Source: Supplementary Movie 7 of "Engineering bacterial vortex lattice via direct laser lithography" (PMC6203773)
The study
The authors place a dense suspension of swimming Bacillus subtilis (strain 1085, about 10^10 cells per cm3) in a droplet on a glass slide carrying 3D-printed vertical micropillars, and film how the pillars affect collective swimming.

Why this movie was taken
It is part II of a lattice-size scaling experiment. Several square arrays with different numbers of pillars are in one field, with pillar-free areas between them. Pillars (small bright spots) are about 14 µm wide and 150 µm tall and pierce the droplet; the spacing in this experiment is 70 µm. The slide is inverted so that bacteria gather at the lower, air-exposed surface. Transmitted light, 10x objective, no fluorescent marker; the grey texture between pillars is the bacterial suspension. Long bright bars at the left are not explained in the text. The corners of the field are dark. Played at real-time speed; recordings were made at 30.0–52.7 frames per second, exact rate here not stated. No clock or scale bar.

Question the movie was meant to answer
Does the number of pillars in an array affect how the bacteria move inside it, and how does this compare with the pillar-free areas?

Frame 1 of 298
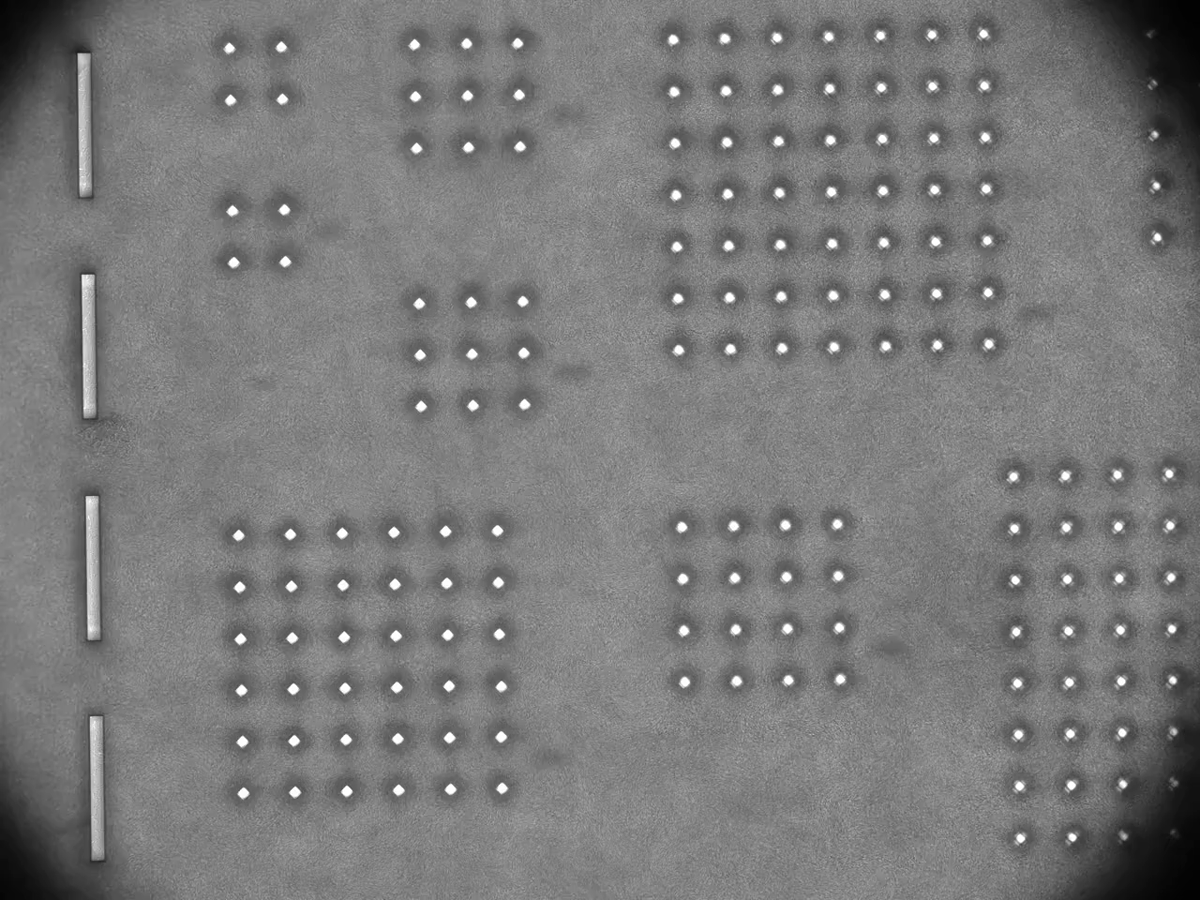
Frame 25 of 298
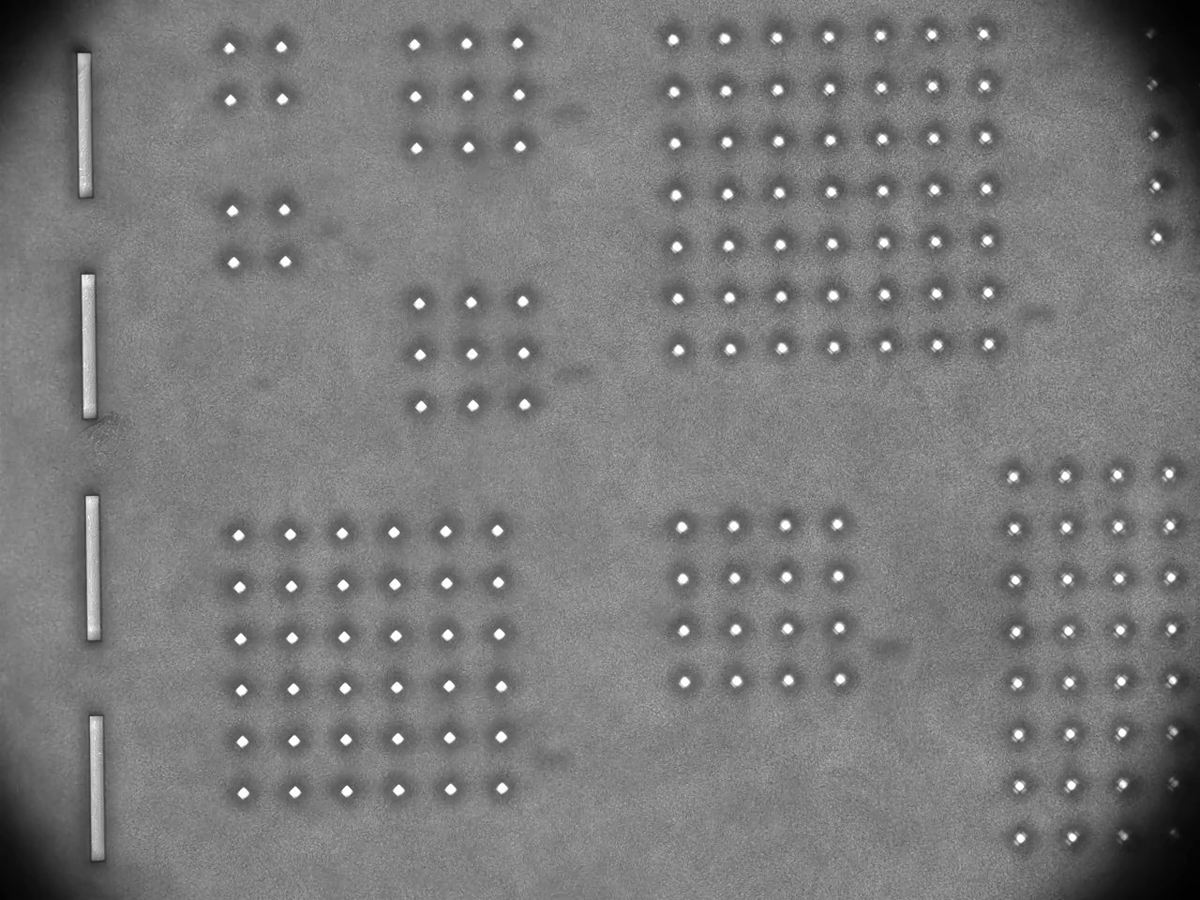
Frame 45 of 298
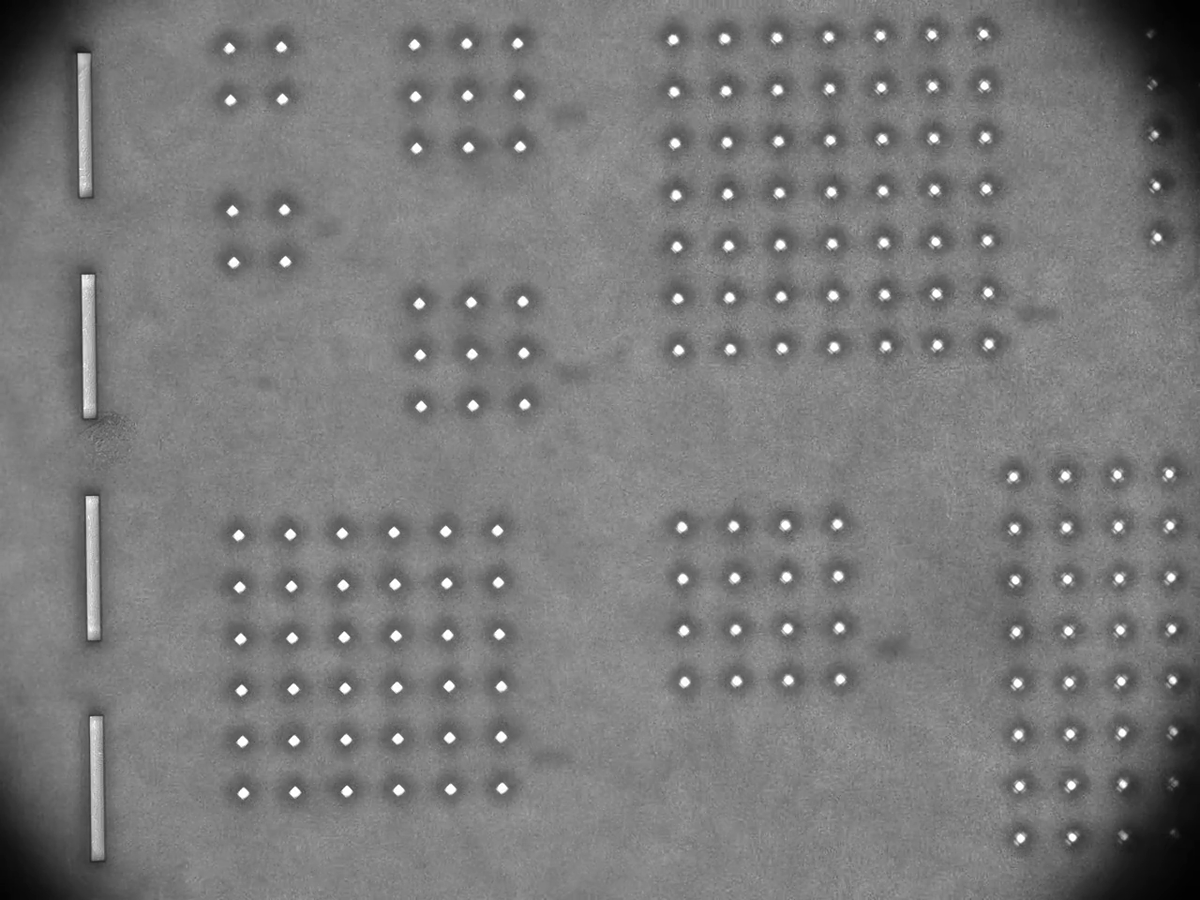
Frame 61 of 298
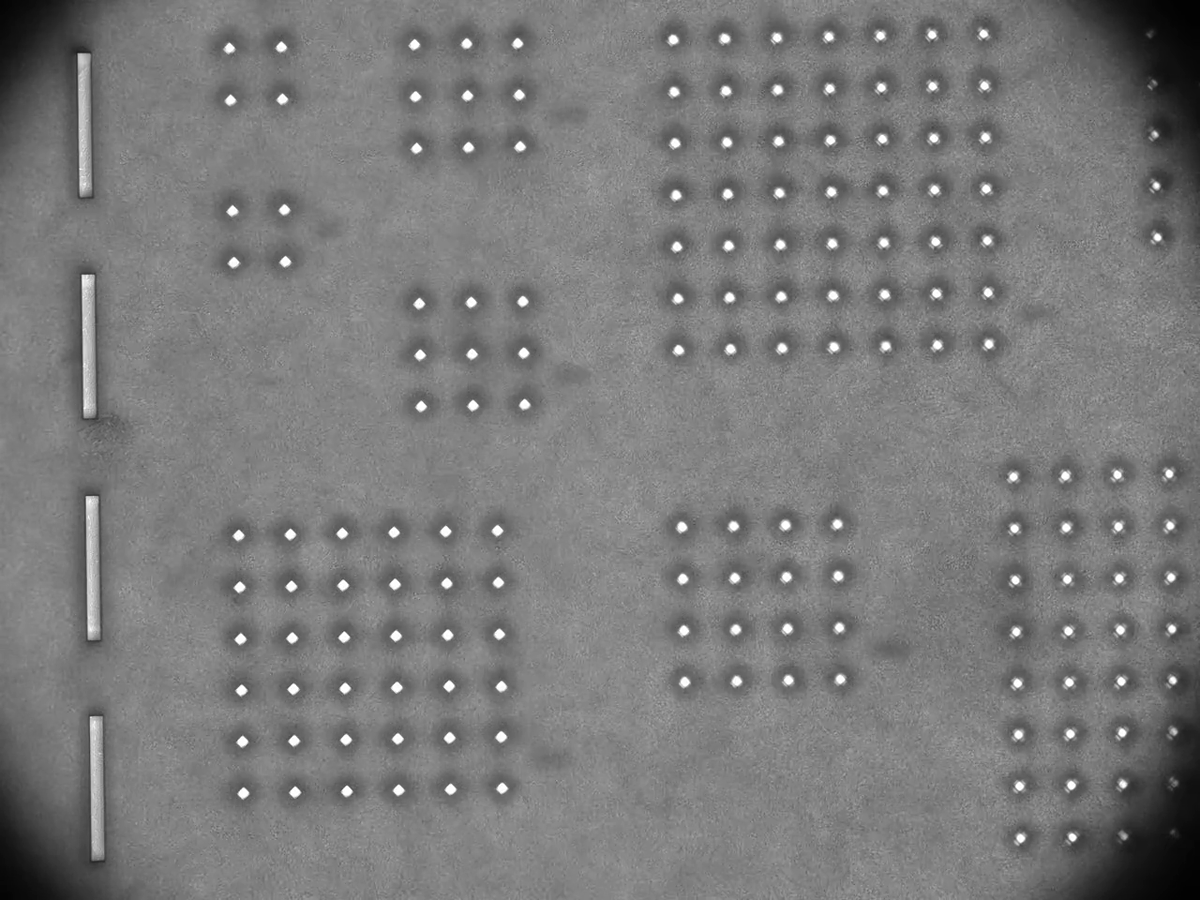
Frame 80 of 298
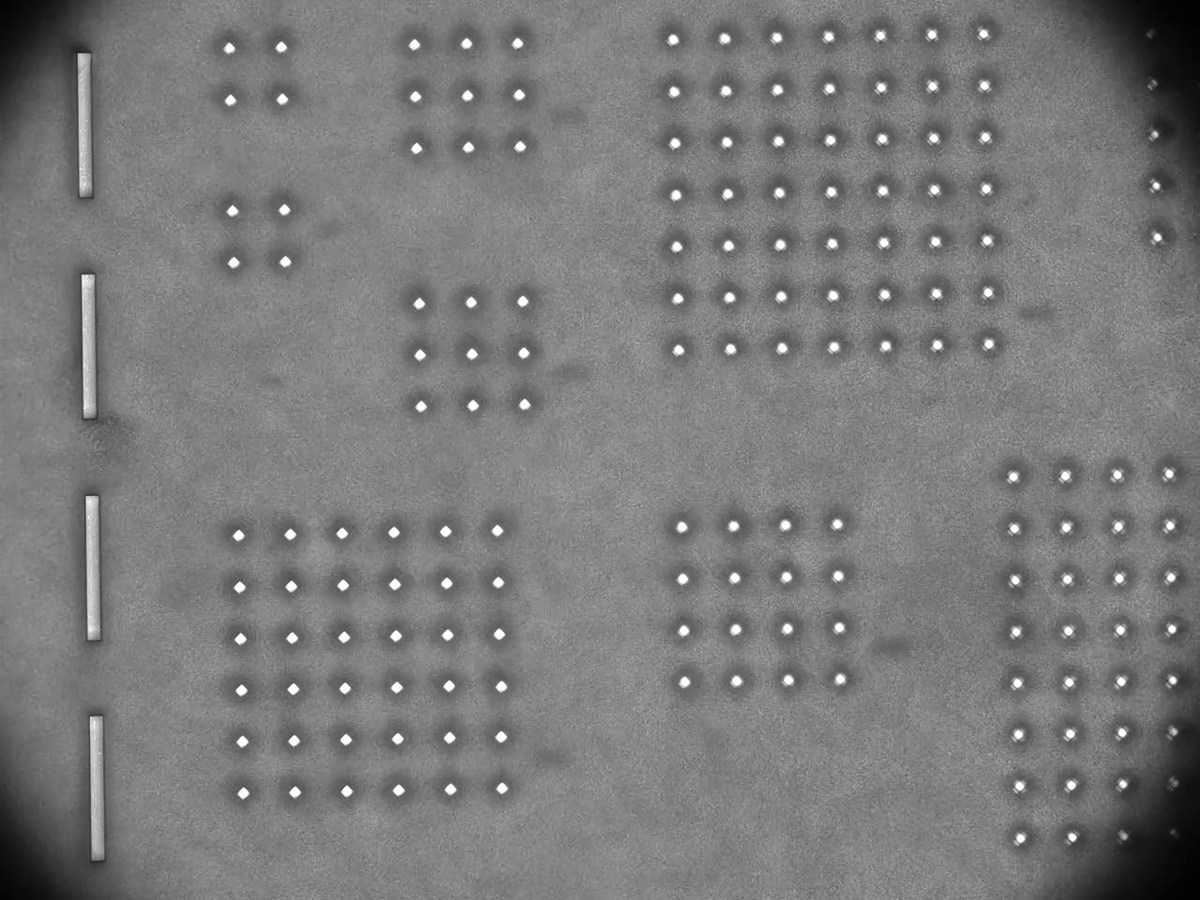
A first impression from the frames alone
Swirl order is not graded with array size; even or odd gap number may matter. Measured opposition of neighbouring gaps is about 97% in the 7×7, but 87% in the 6×6 and 88% in the 4×4. The 7×7 encloses 6×6 gaps, an even side, so its checkerboard has equal numbers of the two rotations. The 6×6 and 4×4 enclose 5×5 and 3×3 gaps, so a perfect checkerboard has one excess swirl (13:12 or 5:4). The companion 8×8 (7×7 gaps) was also only modestly ordered. Guess: unbalanced circulation, or like-turning corners, may favour faults in odd arrays. The weak 3×3 arrays (2×2 gaps, even) show that parity cannot be the only factor; they may simply be too small and exposed. Position on the slide and few replicates are strong alternatives.

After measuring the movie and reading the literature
Even-odd array effect is a short-clip fluctuation
In a ten-second clip the 7×7 pillar array shows the most regular pattern of opposite bacterial swirls, but over the authors' full 133-second record the 6×6 array averages slightly better, the very same 7×7 array was poorly ordered in an earlier take, and a small odd array in another experiment is almost perfectly ordered, so an even or odd number of gaps does not explain the order.

The test that would settle the question, replicate even and odd arrays at random positions, cannot be run: each size from 4×4 up exists once on this slide, filmed in two takes.

Dense swimming bacteria between pillars form swirls that tend to turn opposite to their neighbours. The first reader saw this alternation most perfect in the 7×7 array of Movie 7 and asked whether an even number of gaps helps.

The clip measurement is sound. The authors' overlay gives 96.7% opposite neighbours in the 7×7, 87.0% in the 6×6 and 89.1% in the 4×4. My own velocity analysis of the raw frames gives 95.5, 81.1 and 86.5%.

The generalisation fails. Overlay Movies 9 and 10 begin with the two clips but run for 133 s. Over that time the 6×6 averages 93.5% and the 7×7 90.4%, within error of each other; the 7×7 leads in 3 of 13 ten-second windows. Order fluctuates over 6–7 s, so the clip holds one or two independent samples.

The companion Movie 8 films the same arrays earlier, displaced by 339 pixels. There the same 7×7 averages only 68.7%. All 6 arrays or array parts visible in both takes are more ordered in the later one. Parity, position and pillars were unchanged, yet the 7×7 moved by 22 points. In a separate experiment, Movie 1, an odd 4×4-pillar array at the same spacing reaches 98.6%, while the even 9×9 array of Movie 3 gives 92.9%. A fit gives evenness −0.05 ± 0.08.

Some measurements lean the other way. The 7×7 is top in the opening ten seconds of both takes; one of the short-clip fits gives evenness +0.07 ± 0.10; the paper's even n = 8 array is the most ordered; and faults do not concentrate at edges in the earlier take's 7×7 or 4×4. None survives the longer record or the odd array of Movie 1 as evidence for parity.

Best explanation: faults come and go slowly, small arrays are more exposed, and takes differ for an unidentified reason. A misaligned domain in the earlier 7×7 is inferred from its occupancy map, not followed directly.

The paper fits order to 1/n. Its Fig. 4c and Supplementary Fig. 12b already plot the uneven size dependence, with n = 6 weaker than its odd neighbours in both takes. Parity was not found in the passages read. Open-edged square arrays of either parity can alternate perfectly (established theory).

Verdict: true for ten seconds, not shown to be a property of the arrays.

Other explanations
(a) Even gap number favours order through balanced net circulation: about 3%. For: 7×7 top in the first 10 s of both takes; n = 8 strongest in the paper. Against: 0 of 2 takes over 133 s; the even 5×5 array is second lowest of seven in the first 10 s of take I (60.5%); the odd array of Movie 1 at 98.6%; the paper's n = 6 point is weaker than n = 5 and 7 in both takes. Corner evidence is mixed: corner occupancy 0.92 in the odd 6×6 against 0.83 in the even 7×7 (take II), but 0.68 in the odd 8×8 against 0.76 in the even 5×5 and 0.66 in the even 7×7 (take I). Established theory: with opposing nearest neighbours and open edges any square array splits into two sublattices, so neither parity is frustrated.
(b) Odd gap number favours order: about 2%. For: the n = 6 dip. Against: n = 3 weak in both takes, n = 8 strongest, coefficient within error.
(c) Fixed slide position or pillar defects as main cause: about 3%. Against: the same array in the same place changed by 22 points.
(d) Size/edge exposure: partly true and the authors' explanation; explains weak 2×2- and 3×3-gap arrays here, not the scatter at n = 5–7, nor the near-perfect 3×3-gap array of Movie 1.
(e) Measurement artefact in the clip: under 1%. Two readings agree.

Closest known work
PMC6203773 (source, the only paper successfully opened): same arrays and records; reports order against size with a 1/n fit and plots both takes. Not in it, as far as read: an even/odd comparison, and the 10-s window and same-array checks made here. What is left as new is only a negative check. PMC4742889 (flow-vortex lattices in active matter) and PMC8463610 (active vortex crystals): abstract openings seen only; simulations, no parity test seen. The microfluidic bacterial vortex lattice work cited by the source as ref. 30 was not in the open collection under the id tried. Searches in checks returned no paper on even/odd bacterial arrays; the collection holds only openly licensed work.

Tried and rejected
Duplicate or spliced frames: none in Movie 7. Overlay misreading: ambiguous colours at most 0.4%; overlay frames match the clip. Cropping as cause of the take difference: rejected, the same visible columns give 93.6 against 79.1 (8×8) and 91.3 against 85.4 (6×6). Like-turning corners faulting more in odd arrays: not supported, mixed. Parity fits over clip and full record, with and without cropped and 3×3 arrays: evenness from −0.10 ± 0.09 to +0.07 ± 0.10. Correction to my first draft: I had called the 7×7 second lowest of all sizes in take I; over 133 s it is third lowest by size (4×4 64.2, 3×3 mean 67.7, 7×7 68.7), and I had omitted that it is top in that take's first ten seconds. Movies 1 and 3 were then measured; the 70-µm array of Movie 1 was identified from spacing ratios, and its 80-µm and 60-µm neighbours gave 98.6% and 73.8%.

